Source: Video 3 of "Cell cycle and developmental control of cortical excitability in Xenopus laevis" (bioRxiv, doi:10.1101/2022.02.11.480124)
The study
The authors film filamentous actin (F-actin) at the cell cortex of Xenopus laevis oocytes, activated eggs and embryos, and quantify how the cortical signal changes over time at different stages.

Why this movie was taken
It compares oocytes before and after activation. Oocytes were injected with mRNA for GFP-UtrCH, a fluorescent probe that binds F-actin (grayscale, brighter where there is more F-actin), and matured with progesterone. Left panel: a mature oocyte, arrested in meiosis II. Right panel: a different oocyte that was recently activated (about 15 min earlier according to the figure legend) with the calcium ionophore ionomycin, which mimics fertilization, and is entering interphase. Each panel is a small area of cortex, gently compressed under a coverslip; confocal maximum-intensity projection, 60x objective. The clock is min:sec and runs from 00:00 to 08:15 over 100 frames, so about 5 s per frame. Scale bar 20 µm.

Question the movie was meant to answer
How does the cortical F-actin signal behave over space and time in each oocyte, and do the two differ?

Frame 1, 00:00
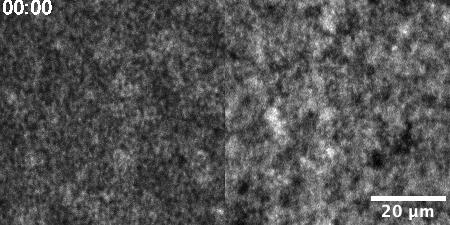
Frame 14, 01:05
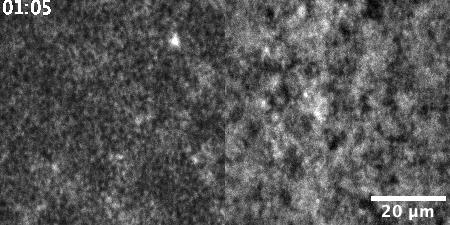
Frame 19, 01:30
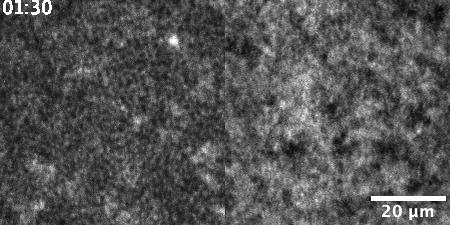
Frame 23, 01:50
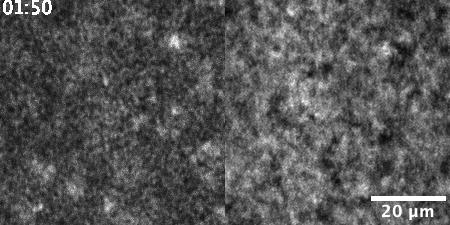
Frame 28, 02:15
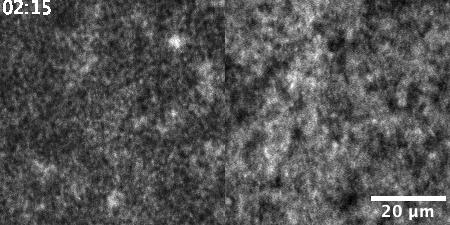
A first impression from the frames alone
Contrast may reverse sign on activation: rare bright foci on an even cortex before, compact actin-poor holes in a rich cortex after. Seen: the arrested oocyte's distinctive events are compact accumulations. The activated oocyte's sharpest events are often compact depletions (05:25-05:35, 06:00, 06:55, 08:10), while its gains are mostly diffuse. Inference: before activation nucleation may be the rare event on a quiescent cortex. Afterwards assembly may be the default, with pulses of inhibition or disassembly as the discrete events. That differs from a simple picture of bright pulses on a quiet background.

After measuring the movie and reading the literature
Activated frog egg actin: holes balance bright patches
In the one activated frog egg shown in this movie, surface actin does not flip from rare bright spots to rare dark holes: transient holes exist, but bright patches are just as compact and somewhat more numerous, as expected of roughly one-minute waves.

First, what could not be shown. The proposed mechanism, pulses of inhibition on a cortex that assembles actin by default, cannot be tested: the movie has no Rho, inhibitor or membrane channel. Each panel is one oocyte.

The first reader proposed that activation reverses the sign of actin contrast. The first half holds in this cell. In the arrested oocyte bright events outnumber dark ones, 107 to 37, where a random field of the same spectrum gives 88 and 87. The foci are lasting patches, not pulses, and are missing as a bias in the first 20 frames. Movie 4's arrested oocyte has them too; Movie 2's shows none clearly.

The second half does not. The named dark spots are real and transient, but the activated oocyte has 81 dark against 117 bright events, of equal size and duration, and a skewness of +0.06. Added artificial holes are detected when numerous; a small population would be missed.

The best reading is low phases of the published one-minute waves. The signal returns after about 55 s, and 53 dark events mirror 73 bright ones in width, height and recurrence. This is weaker than it sounds: a random field with the same spectrum has the same flanks, and only one of the five named holes is a plain trough. One lasts 80 s, one ends a slow decline, and two are cut off by the end of the movie. Moving organelles remain possible for some.

Other recordings give a mixed picture. In Movies 4 and 6 contrast becomes more bright-sided as mean actin falls (rank correlation -0.96 and -0.88); in Movie 2 there is no such relation (-0.11). The paper already plots the related quantities, percent occupancy and separate peaks and troughs. Its Fig 1 also shows dark gaps on bright actin in meiosis I, before any activation.

One residue remains. In Movie 4, some 6 to 20 min after the response, dark events exceed bright ones, 61 to 22, before the balance turns. Clipping reproduces the event ratio but not the long dark tail. It is one perfused cell, and Movie 3, nominally at about 15 min, does not repeat it.

Published activator-inhibitor work allows high-actin states and tunable patterns in oocytes; the passages I read describe no such inversion in activated eggs. The finding is mostly ordinary: reported waves, seen from their troughs.

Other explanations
(1) True inversion, with inhibition pulses as the discrete events. For: 5 real named holes; Movie 4 early has 61 dark vs 22 bright events. Against: 81 dark vs 117 bright in Movie 3. The test that would decide it (active Rho or GAP imaging) cannot be run here. About 7% for Movie 3.
(2) Clipping. Excluded for Movie 3 (<1e-4 saturated). In Movie 4 it explains part: clipping later frames to 3.7% saturation gives skew -0.08, lower tail 3.74 and 9 bright vs 23 dark events, against the real -0.20, 4.17 and 22 vs 61. By event ratio alone (0.39 vs 0.36) clipping could explain the excess; the lower tail is what it does not reproduce.
(3) Moving pigment, granules or exocytosis. Against static objects: pixels alternate. Moving ones cannot be tested; the 80 s hole at frame 84 could be one. About 10%.
(4) Noise or random superposition without true waves: event flanks match surrogates, but the spectrum itself carries a 55 s peak. About 8%.
(5) Contraction, focus or perfusion in Movie 4's early frames: not excluded.

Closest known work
Nearest: the source preprint itself (10.1101/2022.02.11.480124; opened by passages): 58 +/- 6 s waves after activation and occupancy changes. Next: PMC9206115 (Michaud et al. 2022; opened, passages): RGA-3/4 and Ect2 levels tune the immature oocyte cortex from Rho pulses to choppy, labyrinth-like and spiral waves. Same: tunable pattern. Differs: engineered immature oocytes, no measured sign of F-actin contrast in the passages read. PMC4905281 (2016; opened, passages): activator-inhibitor model with a high-Rho/high-F-actin state, applied to the furrow. PMC10918254 (2024; opened, passages): excitability in eggs and embryos as mobile F-actin patches. PMC12324453 (2025; opened, passages): waves and standing oscillations in artificial cortex. PMC2907310: abstract only. Left as new: only the contrast-sign measurement and Movie 4's brief early dark excess (one cell).

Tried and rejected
Skewness at five smoothing scales; square-root and log transforms; lagged skewness (insensitive to multiplicative dark spots); field halves and tiles (first run crashed, a check, rerun); unclipped-pixel selection in Movie 4 (more negative skew, but selection truncates bright values; not used); clipping simulations; event-aligned traces against surrogates and classification of the named holes, which weakened my first statement that most named holes are wave troughs; mean-vs-skew rule in three recordings, which failed in Movie 2. Six searches found no report of inverted actin pulses in frog eggs.

